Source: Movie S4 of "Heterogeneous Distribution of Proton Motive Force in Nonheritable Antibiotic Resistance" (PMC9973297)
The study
The authors expose growing Escherichia coli to two antibiotics in sequence, then measure survival, swimming and membrane potential. Swimming is used as a readout of proton motive force, which powers the flagella.

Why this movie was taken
Most experiments use strain RP437; this movie examines another strain, SDB260, a motile isolate in the BW25113 background. Cells were given rifampicin (blocks transcription; standard protocol 100 µg/mL, 30 min), then ampicillin (blocks cell wall synthesis; 100 µg/mL), and were filmed after 3 h of ampicillin. Single greyscale panel, no fluorescent marker. The general motility method is phase microscopy with a 20× objective, cells diluted in tryptone broth in a tunnel slide between two glass surfaces, recorded at 45 frames per second; it is not stated separately that this movie used those settings. In that method, nonmotile cells can drift at about 3 to 4 µm/s, and a cell counts as motile above 6 µm/s. No clock or scale bar is visible in the first and last frames.

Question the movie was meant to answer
After this treatment, do cells of this strain move, and if so how, and do cells differ from one another?

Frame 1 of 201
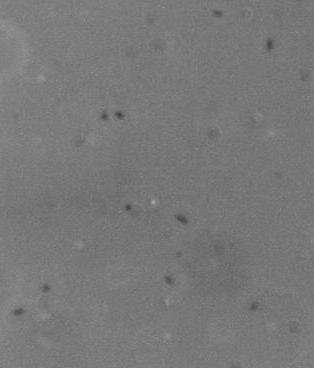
These are individual *Escherichia coli* cells suspended in liquid, each normally driven by several flagella whose rotary motors run on protons flowing inward through the MotA/MotB stators. In other work, motor speed rises with proton motive force (PMF), counterclockwise rotation bundles the filaments for a run, and clockwise switching causes a tumble. Rifampicin stops RNA polymerase from making new transcripts, so growth and new flagellar synthesis should fade, and swimming now would depend largely on motors built earlier and on a membrane still energised. Ampicillin blocks the penicillin-binding proteins that crosslink peptidoglycan and kills mainly growing cells, so growth-arrested cells can tolerate it. The movie asks whether SDB260 cells keep enough PMF to swim, and whether they all do.

After 3 h in ampicillin, about ten cells in focus remain compact, dark, short rods or dots (probably rods seen partly end-on), with no filaments or obvious wall bulges, which fits arrested growth and intact, dense cytoplasm. Bright, blurred bodies are probably cells at other depths, though some could be lysed ghosts; the faint rings could be cells, ghosts or only dirt in the light path. Intact shape does not prove viability or PMF, and one frame cannot separate swimming from drift or Brownian motion; displacement of individual cells will have to decide.

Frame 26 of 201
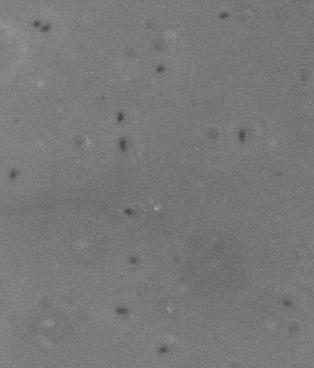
Most in-focus SDB260 cells are swimming, so their flagellar motors are still being driven and enough PMF remains to turn them after 3 h in ampicillin. Several rods travel roughly seven to ten body lengths in different directions, and three more swim into view. One of the neighbouring pair swims past its partner and away. Passive bodies shift together by only about half a length, so flow cannot explain these tracks.

The cells differ: one rod near the lower edge advances only about three lengths, while three stay almost in place, including the partner left behind, which mainly reorients. Those three could have low PMF, lack working flagella or be stuck to the glass.

The swimmers move smoothly without an obvious tumble, and nearly all tracks that bend do so clockwise. In other work, *E. coli* near a solid surface circle clockwise when viewed from the liquid side [PMC13078776], because body and flagellar bundle counter-rotate beside the glass, which is probably the case here. The faint ringed bodies hold position exactly, without even the drift of suspended bodies, so they are not swimmers at other depths.

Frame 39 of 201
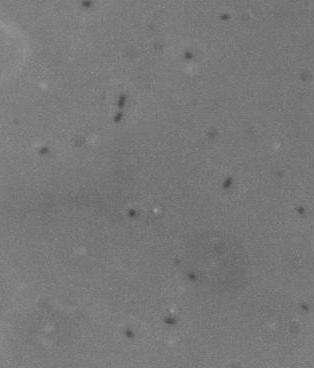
SDB260 cells still turn sustained flagellar thrust into directed swimming, and no clear tumble interrupts the runs. Most swimmers cover three to six body lengths in 13 frames (about 0.3 s if filmed at 45 fps), which fits motors kept supplied with PMF. Two cells that overlapped at the start part in opposite directions, and one leaves the field. Several paths again bend the same way, supporting the near-glass explanation.

The motility classes persist: one rod advances steadily but less than two lengths, whereas three barely shift. A swimmer crosses one of these without stopping, so the two probably lie at slightly different depths and do not adhere. The stationary rod tilts without travelling, perhaps because it is pivoting at an attachment or stirred by the passing cell. Weak PMF therefore cannot be assumed in it.

One bright, out-of-focus body travels two to three lengths, several times farther than the shared drift of the other bright bodies, so cells are probably swimming at another depth too.

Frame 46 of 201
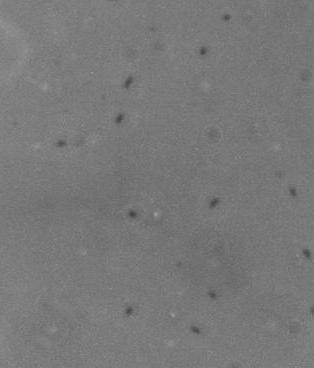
Flagellar thrust stays nearly constant in the swimming SDB260 cells, so their motors show no sign of losing power over these seven frames. About nine cells each advance roughly one and a half to nearly three body lengths in even steps, without stopping or tumbling. Assuming a 2 µm cell and 45 fps, the faster ones reach about 35 µm/s, comparable to untreated wild-type *E. coli* K-12 W3110 in other work (32.5 ± 6.6 µm/s) [PMC7522084]. That argues against a PMF only just sufficient to turn the motors.

One swimmer rocks back and forth while holding its course, probably because its body counter-rotates against the flagellar bundle.

The range of behaviours persists. The swimmer that was crossing the stationary rod pulls clear, and that rod stays put, confirming that they did not adhere. Two other rods also barely move. One slower rod near the field edge covers under a length, yet steadily and at about 10 µm/s on the same assumptions, so it is probably swimming with weaker thrust: fewer working flagella, lower PMF or drag near glass could each explain this.

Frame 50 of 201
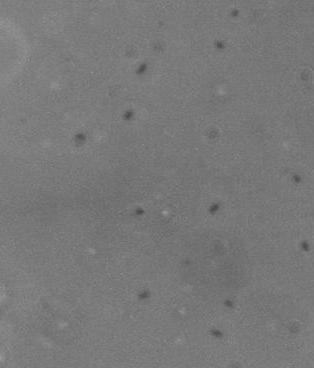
The swimming SDB260 cells keep their flagellar thrust, but the eye-catching advance at the end of this interval is not theirs. Near the end, every cell and bright passive body jumps by roughly two-thirds of a body length in the same direction, whatever its depth. That fits a shift of the sample against the camera better than flow, so it says nothing about PMF.

Before the jump, about eight rods progress steadily in differing directions, and allowing for it they continue without a clear tumble. One bright, out-of-focus body also travels on its own path, probably a swimmer at another depth. Three rods barely move until the jump carries them. Because attached and suspended cells would shift alike, it cannot show whether they are stuck or simply unpowered.

The faint ringed bodies stay fixed even while everything else jumps, so they are probably dirt in the optics, not attached cells or ghosts.

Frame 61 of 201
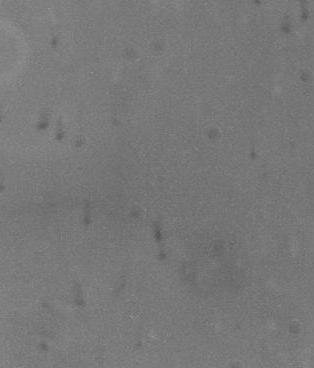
The SDB260 cells have not lost power or lysed here; the sample is being moved to a new field. For the first two frames, eight or so rods still advance in different directions while the same three barely move, so the two motility classes persist to the end of this field. Then every cell, swimming or not, smears out and vanishes together within about two frames, whereas the faint ringed bodies stay exactly in place, which strengthens the case that they are dirt in the optics. Neither lysis nor PMF collapse would remove all cells at once.

Other cells then arrive as parallel streaks that shorten as the movement slows. Their elongated or doubled shapes are motion smear, so they should not be read as ampicillin-induced filaments or dividing pairs. Swimming cannot yet be judged in them, but they offer a second sample of the population. The common jump in my last note was probably the start of this repositioning.

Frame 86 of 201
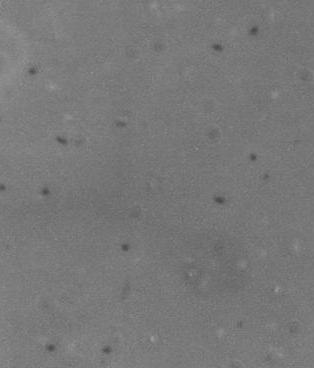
In this second field, most SDB260 cells again convert PMF into sustained swimming, so motility was not peculiar to the first group. Once the repositioning ends, the streaks resolve into compact rods and several cover about five to eight body lengths in different directions. Two pass each other near the lower edge and continue.

The swimmers' paths now curve strongly: at least five in-focus cells turn clockwise, some through about a right angle or more, without stopping. A shared turning sense fits body–bundle counter-rotation beside one glass surface better than random tumbles. One bright, out-of-focus swimmer bends gently the other way, possibly near the opposite glass.

The cells still differ. One rod advances only about half as far, and at least three barely move. Another swims, then halts near the top for the last eight or so frames. A tumble, brief contact with glass or motor slowing could explain it; PMF collapse cannot be inferred from so short a pause.

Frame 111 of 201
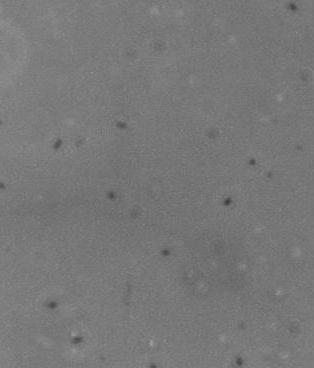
The SDB260 swimmers keep their motors driving smooth thrust along clear arcs, but one of them is brought to a stop. This mid-field rod, among the fast swimmers of the last interval, loses its speed within about three frames, creeps under a length while its axis swings, then holds one spot for the last eight or so frames. There its centre jitters about half as much as, or less than, that of the other non-swimmers. Losing PMF alone would leave it free to jitter as they do, so it has probably been caught on the glass by its body or flagella.

The rod that had probably paused near the top starts slowly, then picks up speed and leaves about 170° from the heading on which it arrived, before curving clockwise. Its membrane was therefore still energised. So large a change of heading suits a tumble or a reversal, though backing away from the glass is possible.

At least four other swimmers cover five to seven lengths, all turning clockwise. The rod near the lower edge makes nearly a U-turn, and two mid-field swimmers bend from upward to downward headings without stopping, as counter-rotation beside glass would produce.

A rod on the left pivots about a right angle in place over the first half, then roughly holds that angle; weak motor torque, loose attachment or Brownian rotation could each explain this. Three or four others barely shift, and their PMF stays unknown. No cell visibly bulges or lyses.

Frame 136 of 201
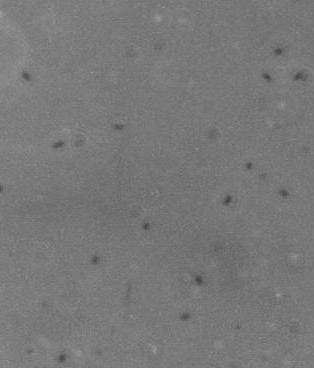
The SDB260 cells keep swimming under steady flagellar thrust, and the new contrast is in how far and how tightly they travel. Several make clockwise arcs of about six to eight body lengths: one mid-field rod turns through more than half a circle, and it and its neighbour pass without sticking. The two straightest swimmers, both coming from the lower edge, cover about nine and eleven lengths. Less drag and less curving farther from the glass could explain both traits, but stronger motors or more flagella could too, so speed alone does not rank PMF. Several more swimmers enter from the sides, and no clear tumble appears.

The rods without headway do not behave alike. Bright out-of-focus bodies drift together by about half a length. One non-swimming rod moves along with them, as a suspended cell without thrust would. Two others keep their centres fixed while tilting, which suggests tethering to the glass; one of these is the rod that had swum until it was caught in the last interval, and it now rocks through roughly 60° on the spot. Their rotation is irregular, so whether motors or thermal motion drive it, and their PMF, stay unknown.

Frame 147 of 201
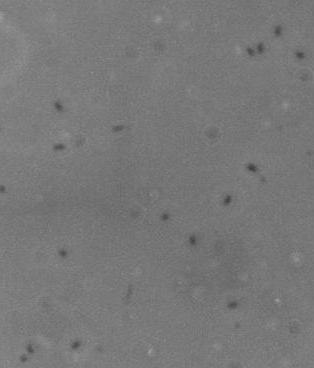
The swimming SDB260 cells keep their flagellar thrust, but cells travel at clearly different rates. Over these 11 frames, three nearly straight swimmers cover about four to five body lengths, while a mid-field cell and one of the upper group advance only about two, both bending clockwise without stopping. Thrust or wall drag could set this range; PMF is only one candidate.

Swimmers also meet without visibly losing drive. Two crossing near the lower edge separate and continue, and two in the upper group converge side by side. Another swims up to a stationary rod and ends overlapping it, so the longer body there is two superimposed cells, not a filament or a dividing cell. Whether they touch or lie at different depths is not yet clear.

About five rods make no headway, one of them tilting slightly. Their lack of progress still leaves PMF unresolved. No lysis is visible.

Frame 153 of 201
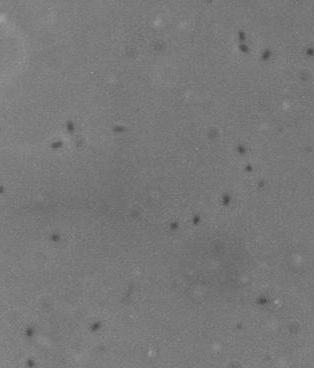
The SDB260 cells keep their motors driving even thrust, and close encounters between them change nothing. The swimmer that had overlapped a stationary rod pulls clear by about two body lengths, while the rod stays in place. This confirms that the longer body was two cells and that they do not stick together, although whether they touched remains unknown. The two converging cells in the upper group also overlap briefly, then part on different headings.

Cells still differ in speed: the fastest swimmer, near the lower edge, covers nearly three body lengths in six frames, whereas others cover one or less. Even the slow ones move in steady steps, which drift in a common direction cannot explain. Fewer flagella, wall drag or lower PMF remain possible reasons.

One rod creeps about a quarter length, and others barely shift, one of them tilting in place, so their PMF is still unresolved. No tumble or lysis is evident.

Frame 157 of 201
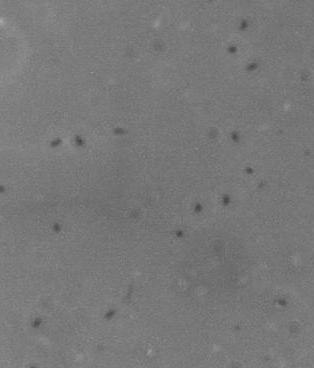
SDB260 cells keep their motors driving steady thrust, and the swimmers and non-swimmers now separate cleanly. Over four frames, about ten in-focus cells travel roughly 0.8 to 1.7 body lengths in even steps, while about four rods shift by no more than a quarter length. If cells are 2 µm long and were filmed at 45 fps, even the slower swimmers exceed the 6 µm/s motility cutoff, so drift does not explain them. The non-swimmers' small shifts fall within drift or Brownian range, and they do not all share a direction. Being non-motile still does not reveal their PMF.

The two cells that had just overlapped in the upper group now part, one going up and the other left, while their neighbour swings from a downward toward a leftward heading. That is again a clockwise bend, as expected beside glass. Another swimmer passes close to a nearly stationary rod without dragging it along. No clear tumble or lysis appears.

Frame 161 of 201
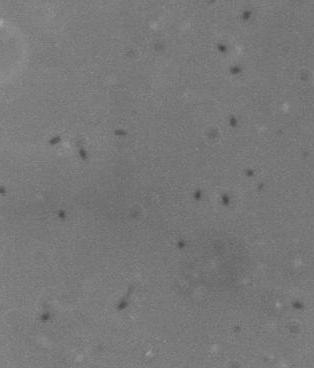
The SDB260 swimmers hold their thrust for another four frames. About ten in-focus cells advance roughly 1 to 1.6 body lengths in fairly even steps and in different directions, whereas about five rods move no more than a fifth of a length. Those cells keep the same motility class as before over this short step. That does not make the class a fixed property of each cell: one of these resting rods swam fast early in this field until it was apparently caught on the glass. Attachment, motor output or lack of flagella could each hold the others; the frames cannot say which.

The upper-group cell I described swinging from a downward heading settles into a leftward one, completing a gradual clockwise bend rather than a tumble.

A swimmer near the lower edge closes on a faint, thin, stationary body until their outlines join. Because they began well apart, this is an overlap and not a dividing cell. The thin body is itself about twice as long as the swimmers and much paler, so it could be an elongated cell that has lost density, an out-of-focus cell or debris. Whether the swimmer touches it is still open, since it has not yet passed.

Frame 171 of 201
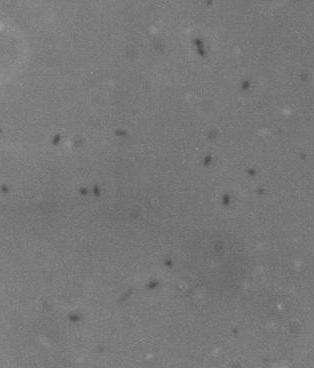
The SDB260 swimmers keep converting PMF into smooth thrust: nine in-focus cells advance about two to four body lengths over ten frames, and at least six bend clockwise, again as expected beside glass. Two more leave the field. In the upper group, a faster swimmer curves from a leftward to an upward heading and catches the cell ahead until they lie end to end. They look like a dividing pair but began apart, so this is an encounter and not division or filamentation under ampicillin. Two others meet from opposite headings and end side by side; whether any of these four touch is unclear.

The swimmer overlapping the thin, faint body goes past without slowing and leaves it in place, so the two did not stick. The body ends about 25° more tilted, perhaps turned by the passing cell, but it had been changing angle slowly before, so the cause is uncertain.

About four rods still make no headway. One tilts roughly 30° with its centre fixed, as a tethered cell would, but Brownian rotation or weak motor torque could also do this, so its PMF remains unknown. No clear tumble or lysis appears.

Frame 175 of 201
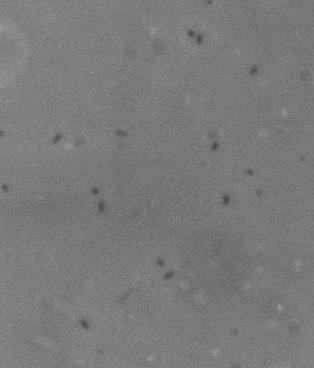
The swimming SDB260 cells resolve last interval's encounters by swimming through them, so even close approach does not interrupt motor-driven thrust. The two that had come side by side separate: one continues to the right while the other bends clockwise and heads down, opening a gap between them. The end-to-end pair in the upper group splits into two distinct rods on slightly different upward headings, though still close together. This supports reading them as an encounter rather than a dividing cell. Two swimmers near the lower centre also pass in opposite directions.

Nine in-focus cells advance about 0.8 to 1.8 body lengths in even steps, without a clear tumble, and the range of speeds persists. Of the non-swimmers, two rods hold almost exactly still over these frames. One is the former swimmer caught earlier and is probably fixed to the glass; the other has crept about a length since the field came into view, in the direction the bright suspended bodies drift, so it may lie loose near the surface. Two small rods shift by about a fifth of a length, roughly as far as some bright out-of-focus bodies, so they may be suspended and drifting. Their PMF remains unknown. No lysis is visible.

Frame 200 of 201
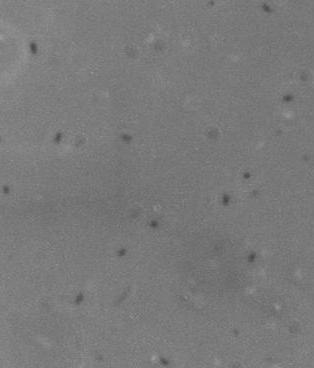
The SDB260 swimmers keep motor-driven thrust to the end of this interval, but one briefly loses headway. That rod, swimming rightward below mid-field, covers about eight body lengths, then stops for about three frames while its axis swings from nearly level to steep, and in the last frame it edges along its new axis. A motor switch that opens its flagellar bundle (a tumble) or contact with glass could cause this, and PMF loss cannot be inferred from so short a stop.

At least six other cells bend clockwise without stopping, two of them passing about a body length apart. The close upper pair diverges: one leaves the field, while the other arcs clockwise along the upper edge and turns back into view. Separate courses are further evidence against division.

About five rods make no net run: one, the former swimmer caught on the glass, holds still, one rocks about its centre, and another creeps under a length. Across both fields, then, most in-focus cells retained enough PMF to swim after 3 h of ampicillin, and none visibly lysed. Why most of the minority stayed non-motile, and whether swimmers could regrow, remains untested here.

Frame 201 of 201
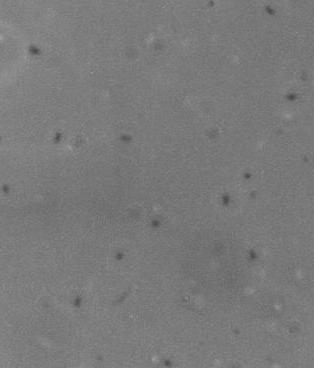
The SDB260 cells show no change of state in this single-frame step. About seven in-focus swimmers each advance roughly 0.2 to 0.4 body length in different directions, so motor-driven thrust, and the PMF behind it, lasts to the final frame. The rod that had just lost headway shifts about a fifth of a length along its new, steep axis, the second such step in that direction, so it has probably begun to swim again roughly at right angles to its old course. That suits a tumble, although two small steps cannot exclude release from contact with glass. At least three other rods barely shift.

One cell near the upper left turns its axis from nearly upright to closer to level while its centre advances about a quarter length, its usual step. Its axis had swung to and fro in the same way over the preceding ten or so frames without any loss of headway, so this is probably the body wobbling as it counter-rotates against a turning flagellar bundle, and not the start of a tumble. At 45 fps the turn takes about 22 ms, too fast for thermal rotation of a free rod. No lysis is visible.

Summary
SDB260 cells swim when inward proton flow turns their flagellar motors, so sustained swimming shows that PMF remains. If filmed at 45 fps, the movie spans about 4.5 s, well after the drug treatments.

In the first field (frames 1–50, about 0–1.1 s), most in-focus rods ran smoothly in different directions; the faster ones reached roughly 35 µm/s, assuming 2 µm cells. Three barely moved. The sample was repositioned around frames 50–65 (1.1–1.4 s), so cells disappearing then is not lysis.

In the second field (to 4.5 s), most cells again swam. Nearly all that curved did so clockwise, some through a full circle, probably because body and bundle counter-rotate beside glass. Cells passed or overlapped and separated without sticking. One fast swimmer lost headway around frame 88, was fixed in place by about frame 103 and never left again, probably caught on the glass. Another halted over frames 78–86, then left almost opposite to its incoming heading. A third stopped over frames 197–199 and edged off roughly at right angles. About four or five rods made little or no headway. No cell visibly lysed, and every swimmer was a compact rod; one thin, pale body was about twice as long.

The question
Yes: most in-focus SDB260 cells move by active swimming, in smooth, often curved runs, at typically about 30 µm/s on the same assumptions. Frames 1–50 show this in one field and 65–201 in another. Differing directions and even steps exclude drift, most cleanly at frames 153–161; suspended bodies drift together at only about 2 µm/s.

Cells do differ: swimmers vary in speed (mostly about 17–36 µm/s) and curvature, and a minority stay non-motile (frames 136–161, 201). The non-motile cells are not one class. Some creep with the suspended bodies, as free cells without thrust would, while others stay put or pivot, and one of these had been a swimmer.

The movie answers whether and how cells move clearly, but explains the differences only partly. It cannot say which non-swimmers lack PMF or working flagella, and the arrested swimmer shows that non-motile need not mean unenergised. Without an untreated control or a regrowth test, it also cannot show what treatment changed or which cells survive. Dead, lysed cells may be missed.

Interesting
1. Abrupt reorientations were rare: about 34 s of combined swimming contained only two stops followed by a new heading. In other work, *E. coli* near a wall in still fluid tumbled about 0.5 times per second [PMC5082759]. Treatment might lower CheY-P or bias motors toward counterclockwise rotation, but tracks are short, small tumbles could be missed, and strains and methods differ. Confidence: low to moderate. Test: longer tracks away from glass, with and without drugs, plus tethered-cell switching and a *cheY* control.

2. A swimmer became fixed during the movie, jittering far less than drifting non-swimmers, and at first rocked on the spot. Some non-motile cells may therefore be attached cells whose membranes are still energised, so motility counts could underestimate energised cells. Confidence: moderate for attachment, low for continued PMF. Test: high-speed imaging with a membrane-potential dye, flagellar labelling and a protonophore such as CCCP.

3. A thin, faint body, about twice the length of the swimmers, stayed near one place through the second field and turned slowly. It could be a low-density ghost of an elongated cell, an out-of-focus cell or debris. Confidence: low. Test: focus stacks with propidium iodide and a membrane dye.

